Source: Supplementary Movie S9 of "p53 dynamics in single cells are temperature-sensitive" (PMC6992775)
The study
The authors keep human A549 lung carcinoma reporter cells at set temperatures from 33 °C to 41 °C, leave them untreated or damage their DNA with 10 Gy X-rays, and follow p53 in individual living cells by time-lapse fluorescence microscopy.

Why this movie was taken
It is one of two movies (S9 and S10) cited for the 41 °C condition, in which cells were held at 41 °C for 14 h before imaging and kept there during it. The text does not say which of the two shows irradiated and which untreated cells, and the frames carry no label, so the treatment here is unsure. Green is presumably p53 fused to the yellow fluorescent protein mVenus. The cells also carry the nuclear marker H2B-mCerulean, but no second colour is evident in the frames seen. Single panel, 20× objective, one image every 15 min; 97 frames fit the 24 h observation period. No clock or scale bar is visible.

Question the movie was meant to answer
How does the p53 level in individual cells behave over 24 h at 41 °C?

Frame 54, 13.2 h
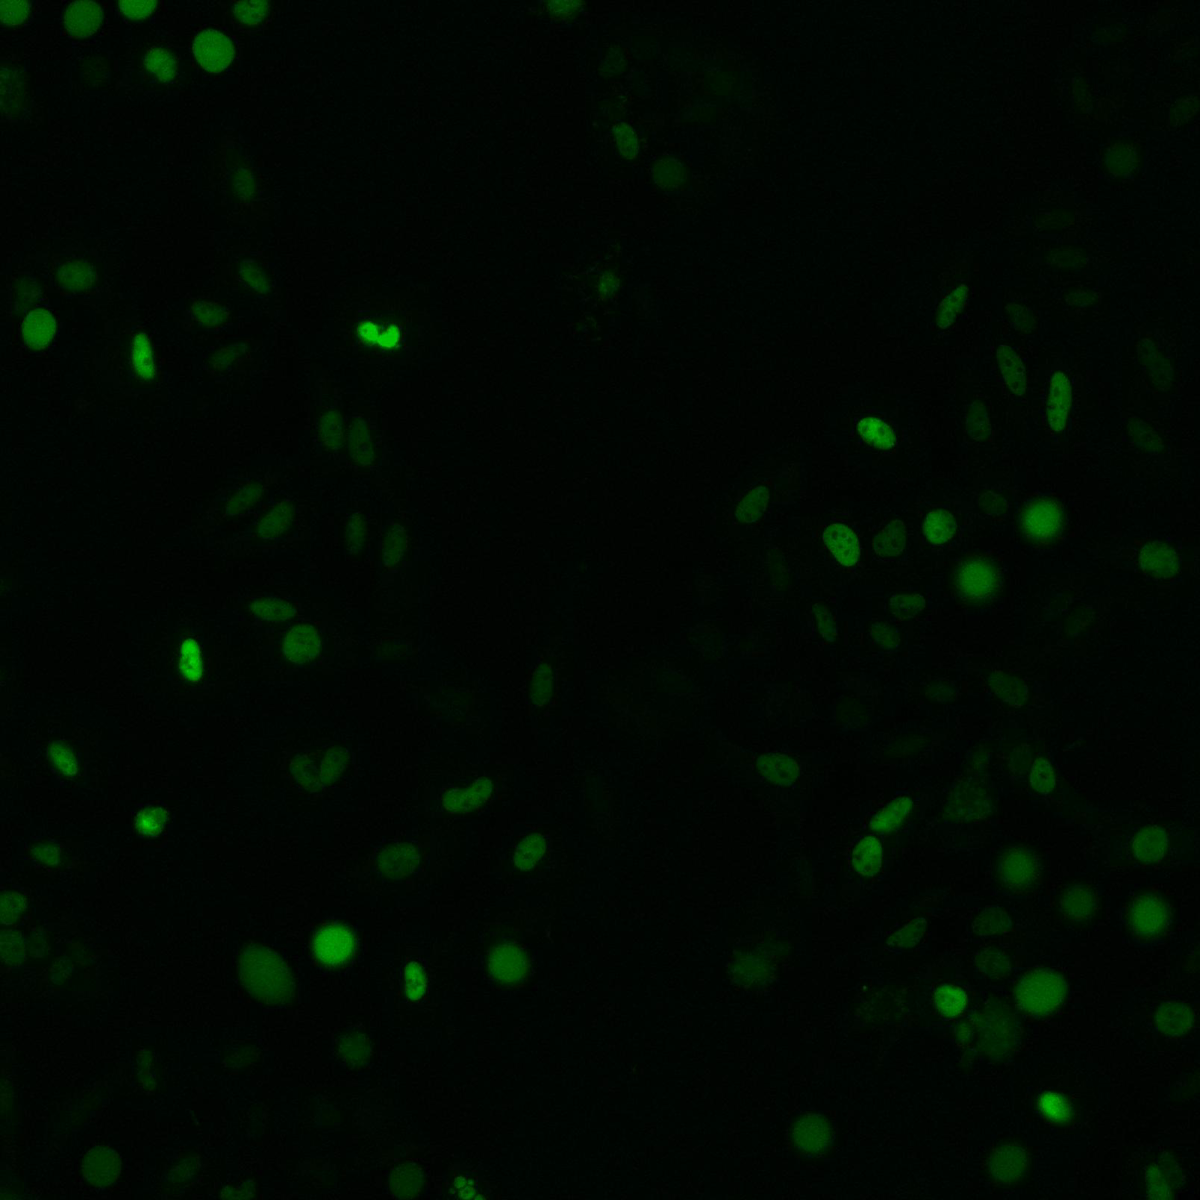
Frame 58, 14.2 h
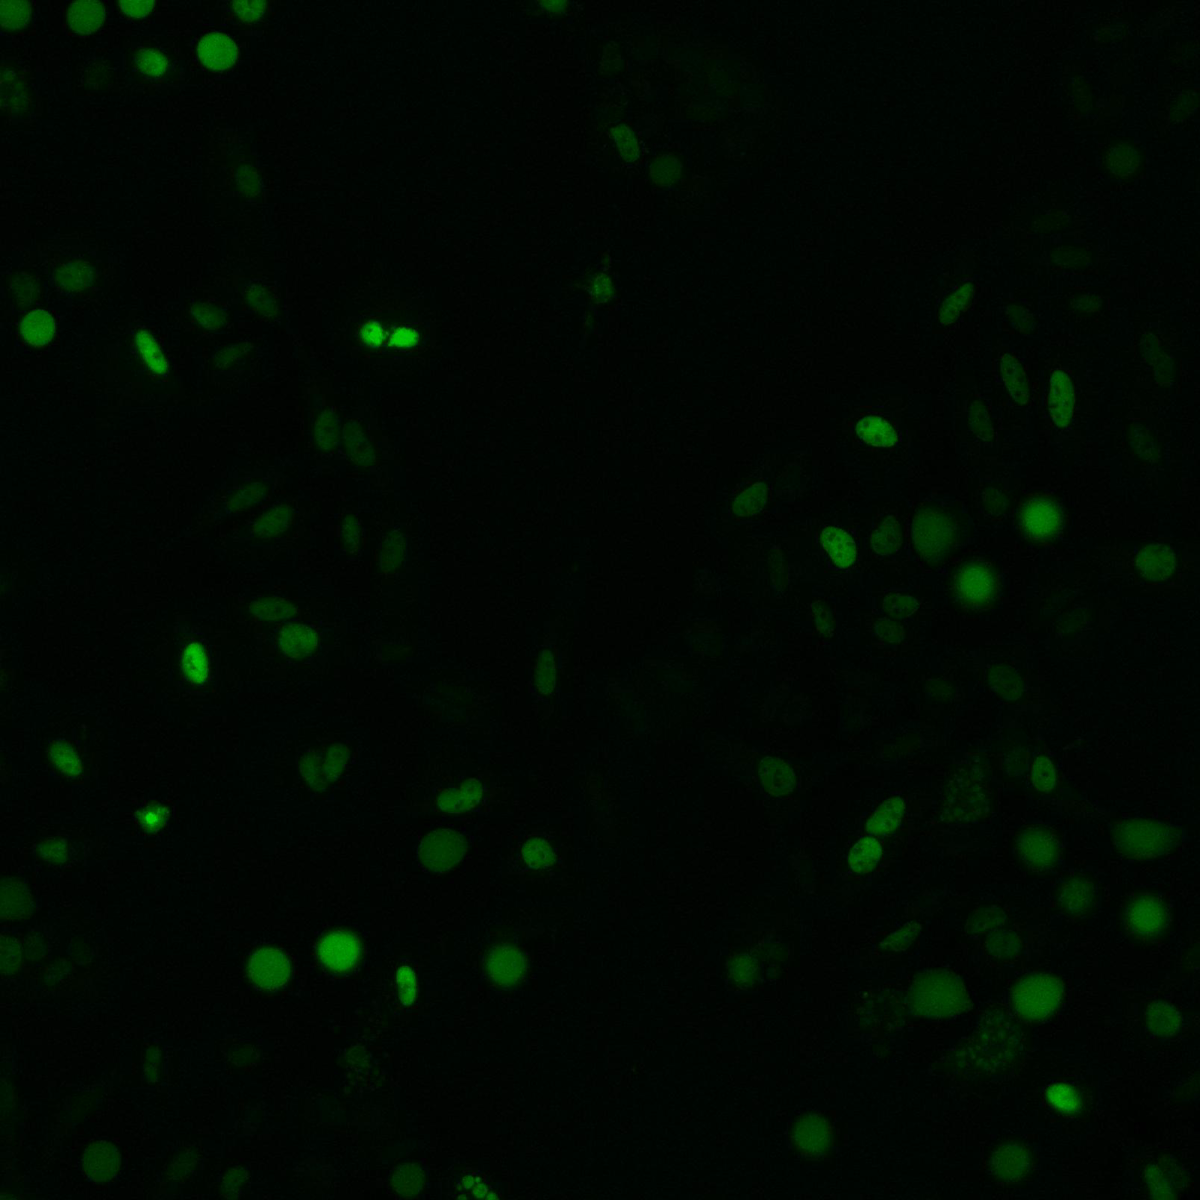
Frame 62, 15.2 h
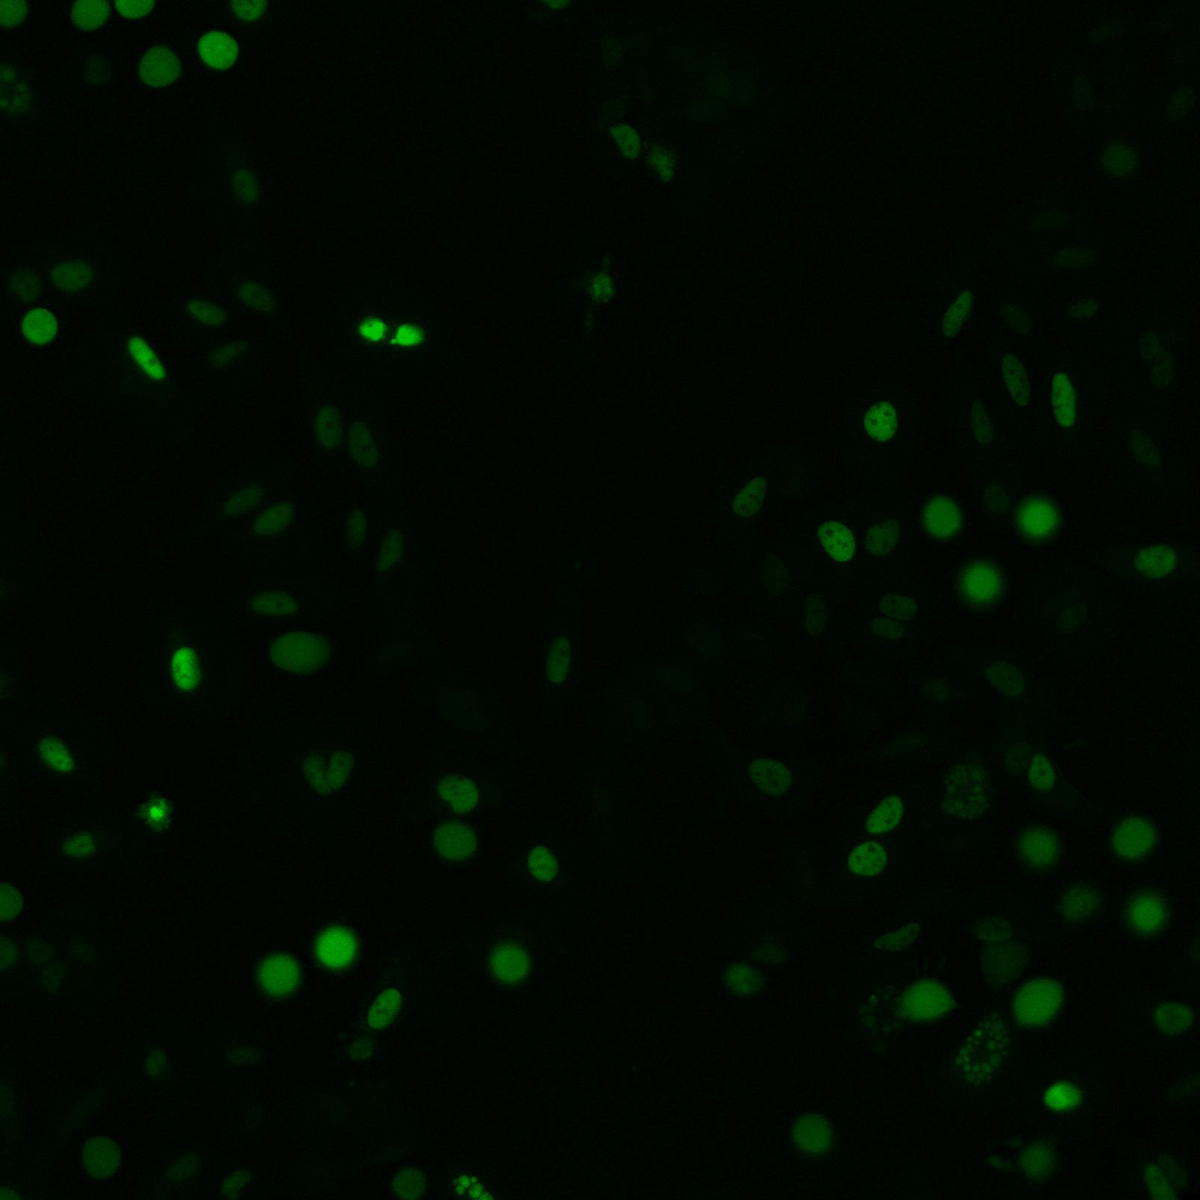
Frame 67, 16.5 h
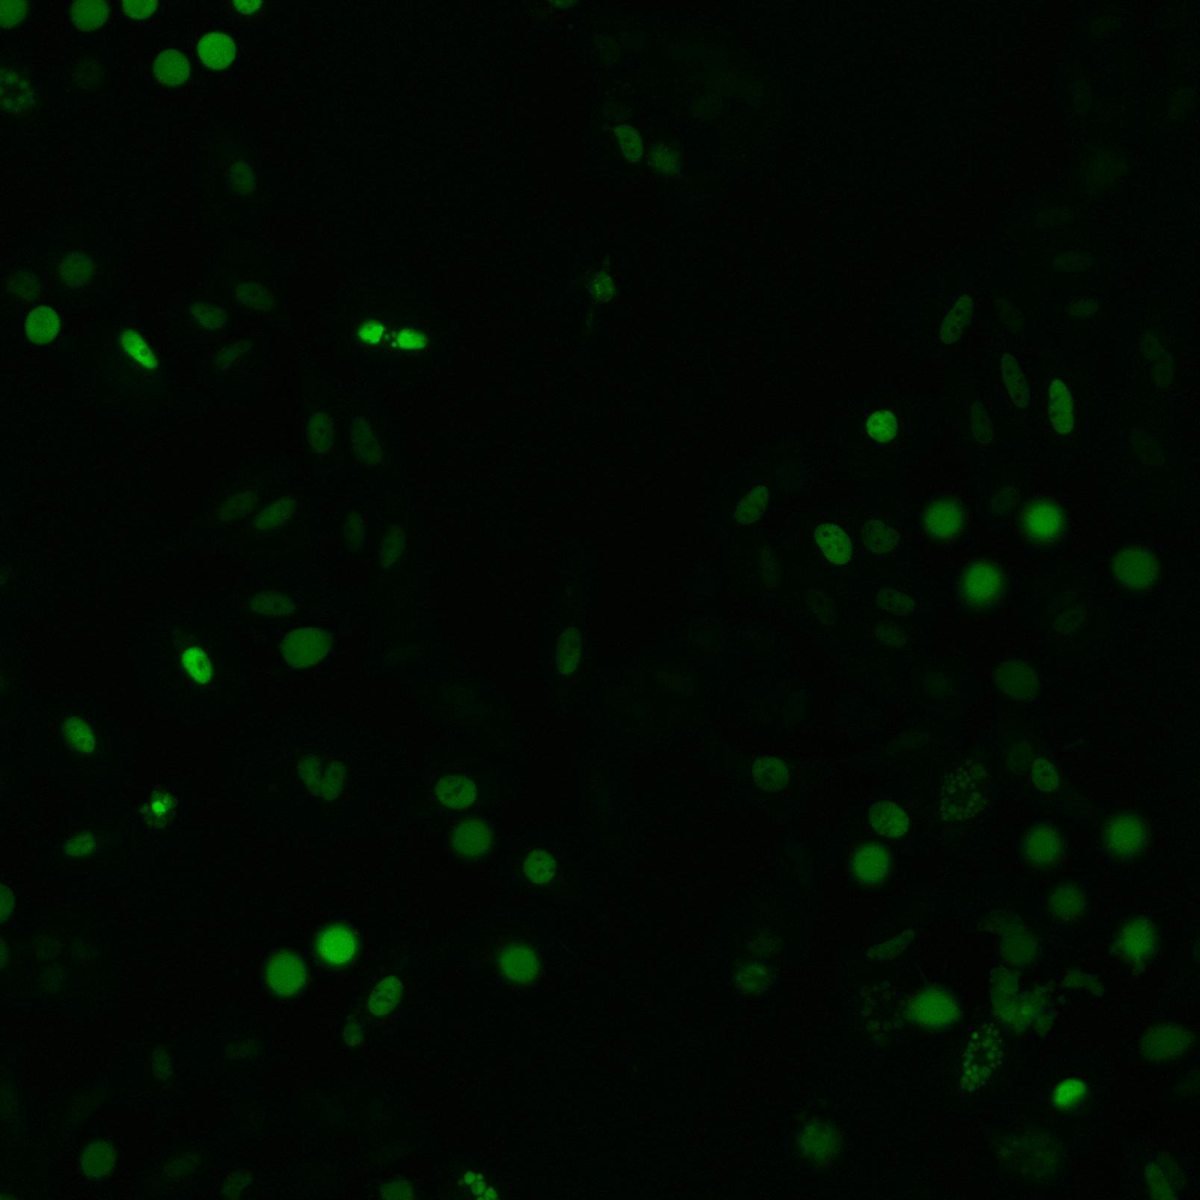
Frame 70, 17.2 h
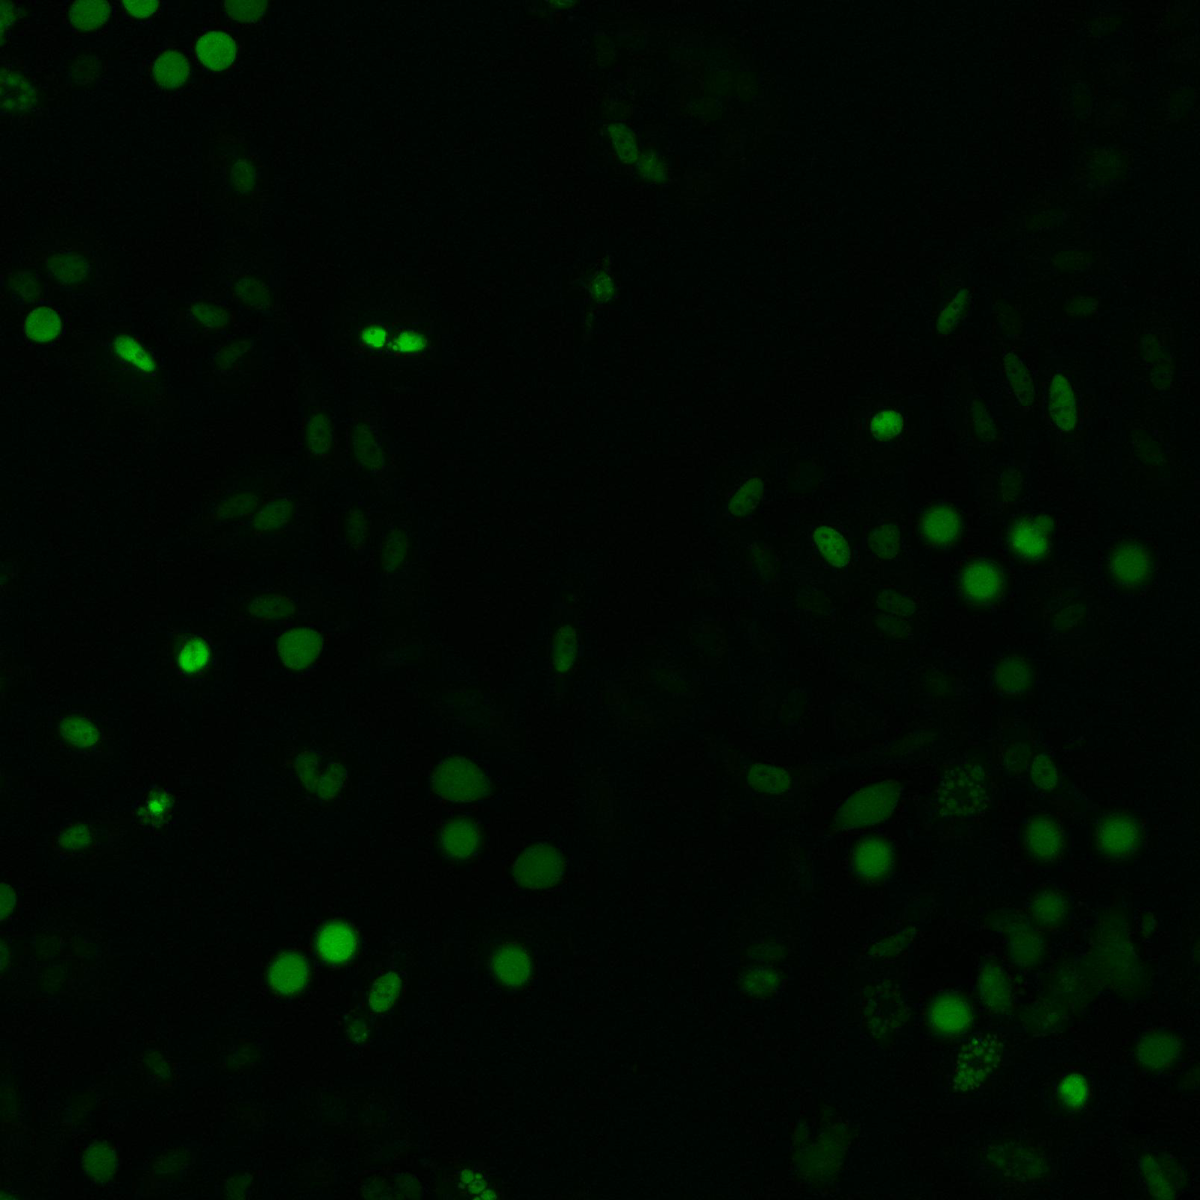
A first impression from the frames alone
P53 keeps concentrating in post-slippage grains while p53 falls in undivided interphase nuclei, and grains within one cell differ in size and brightness. Seen: faint specks at 13-14 h become fewer, larger and much brighter, and by 22-24 h the lowest speckled cell is among the brightest objects, while most tracked interphase nuclei end well below their peak. Adjacent grains differ clearly. Inference: slippage may give its own p53 input, through extra centrosomes, long-mitosis memory or micronuclear damage. Uneven grains suggest separate envelopes with different import capacity or some ruptured. Re-import from cytoplasm, cell contraction or p53 aggregation could also brighten grains without new p53.

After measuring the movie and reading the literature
Shattered nuclei refill with p53; few gain more
At 41 °C some lung cancer cells round up for hours, fail to divide and rebuild their nucleus as a cluster of tiny ones that refill with p53; in 2 of 11 measured cells the cell's total p53 then about doubled while most ordinary nuclei tracked were fading, but in most cells the change was no larger than ordinary nuclei can show.

What speaks against the finding comes first. Of 11 slipped cells whose whole-cell p53 I could measure, only 2 rose more after mitotic exit than every unslipped nucleus tracked over the same hours: S9 cell B (2.29-fold, 0 of 28 nuclei) and S10 cell G (1.91-fold, 0 of 62). Five others rose 1.14 to 1.54-fold, within the range of ordinary nuclei, and four did not rise. G's box included dim neighbours; a bright-pixel mask shows it only regaining its mitotic level. B alone passes both tests cleanly.

What is seen is nevertheless striking. At 41 °C cells lose the nuclear outline, stay round with p53 throughout for hours, then bleb, flatten without dividing and build many small round bodies that fill with p53. This looks like mitotic slippage with micronucleation. The other 41 °C movie shows it too. No DNA channel is present, so the identity of the bodies is inferred.

Thus the first reader's picture is partly right. Bodies brighten while most tracked undivided nuclei fade (28 of 133 tracked, median end/peak 0.61). But for most cells the brightening is mainly p53 returning to nuclei: F's bodies became crisp at constant whole-cell signal, and A only regained what it lost at exit. In B, p53 truly increased: 54 in mitosis, about 45 after exit, 100 at the end, with a near-constant footprint.

Unequal brightness among bodies tracks their size in 4 of 6 cells, as thickness would produce in widefield; different import or rupture is not needed but, in the other two, not excluded.

The cause is untested. The reporter has a constitutive promoter, so B's gain suggests slower loss or resumed synthesis. Long mitosis is known to activate p53 after exit (a check opened; a check abstracts), heat is known to cause slippage, and multinucleated cells build up p21 unevenly. A stopwatch or damage signal and simple recovery of synthesis are about equally likely. S6 and S7 give no usable negative.

The source paper's 41 °C plots (Figs 2, 3, 5, Supp Figs 2 and 6) show population levels, divisions and heterogeneity, not slippage; its Methods interpolate over divisions. What remains new is a small live example under heat with mixed outcomes. The decisive experiment is H2B plus whole-cell p53 in many cells, against arrest duration, with and without USP28.

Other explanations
1. Redistribution alone in every cell. For: F, M, E2, H do not gain; A only regains its mitotic level; G's bright-mask sum returns to its mitotic value. Against: B doubles. 10% for all cells, main cause in most.
2. Ordinary cell-to-cell variation in the 41 °C response, unrelated to slippage. For: C, A, K, E, L fall inside the unslipped range, and the paper reports strong heterogeneity. Against: B and G exceed all tracks. 35% for the group.
3. Resumed protein synthesis after mitosis with slow p53 loss at 41 °C, no slippage-specific signal. For: constitutive promoter; dip at exit, then recovery. Against: G later declines (box 190 to 126, mask 125 to 73). 40% for B and G.
4. Slippage-specific input (stopwatch, mitotic DNA damage, micronuclei, extra centrosomes). Established elsewhere for prolonged mitosis; not testable here. 45% for B and G.
5. Contraction or refocusing. For: bodies sharpen; the dip at exit may itself be optical. Against: B's large-box integral doubles at near-constant footprint. 7% for B.
6. p53 aggregates rather than micronuclei. Against: smooth round bodies forming at mitotic exit. 8%; needs H2B.
7. Different import or rupture between bodies. For: no size relation in B and D. Against: size explains part of the spread in 4 of 6, as thickness would in widefield. Not needed; not excluded.

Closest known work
Nearest opened: PMC4389791 (opened, passages): exit from prolonged drug-induced mitotic arrest is followed by ATM/Chk2 signalling and p53 phosphorylation. Same: p53 activation after slippage. Differs: drug, immunoblots.
PMC8035210 (opened, passages): multinucleated RPE1 cells accumulate p21 steadily and unevenly among compartments (n = 3 cells). Differs: p21, CENP-E inhibitor.
PMC6721694 (opened, passages): heat shock causes mitotic slippage in about 74% (MGC-803) and 63% (MCF-7) of mitotic cells. Differs: no p53 trace in the passages.
Not opened, abstracts only: PMC4946878, PMC11466822, PMC12815461 (53BP1-USP28 stopwatch); PMC12316910 (MDM2 loss in long mitosis).
What is left as new: live p53 traces through slippage under sustained 41 °C, in few cells and with mixed outcome. Six searches found no paper with this; that is a limited search.

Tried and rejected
A claim of net gain in most slipped cells was dropped after the matched-window comparison. G's box sum was tested with a bright-pixel mask and weakened. The component mask lost cell C (f48-84) and F (f96), so boxes were used. A wide B box caught a neighbour before exit; tighter versions agree on the later rise. A's halo-subtracted late trace was erratic (58-106), unused. K after f87 and H are disturbed by neighbours. D was not integrated (overlap). A check returned nothing and was rerun. The cluster detector is not specific and gives no usable negative for S6 or S7. Arrest duration against gain was not tested; H2B, import and damage cannot be tested in one green channel.

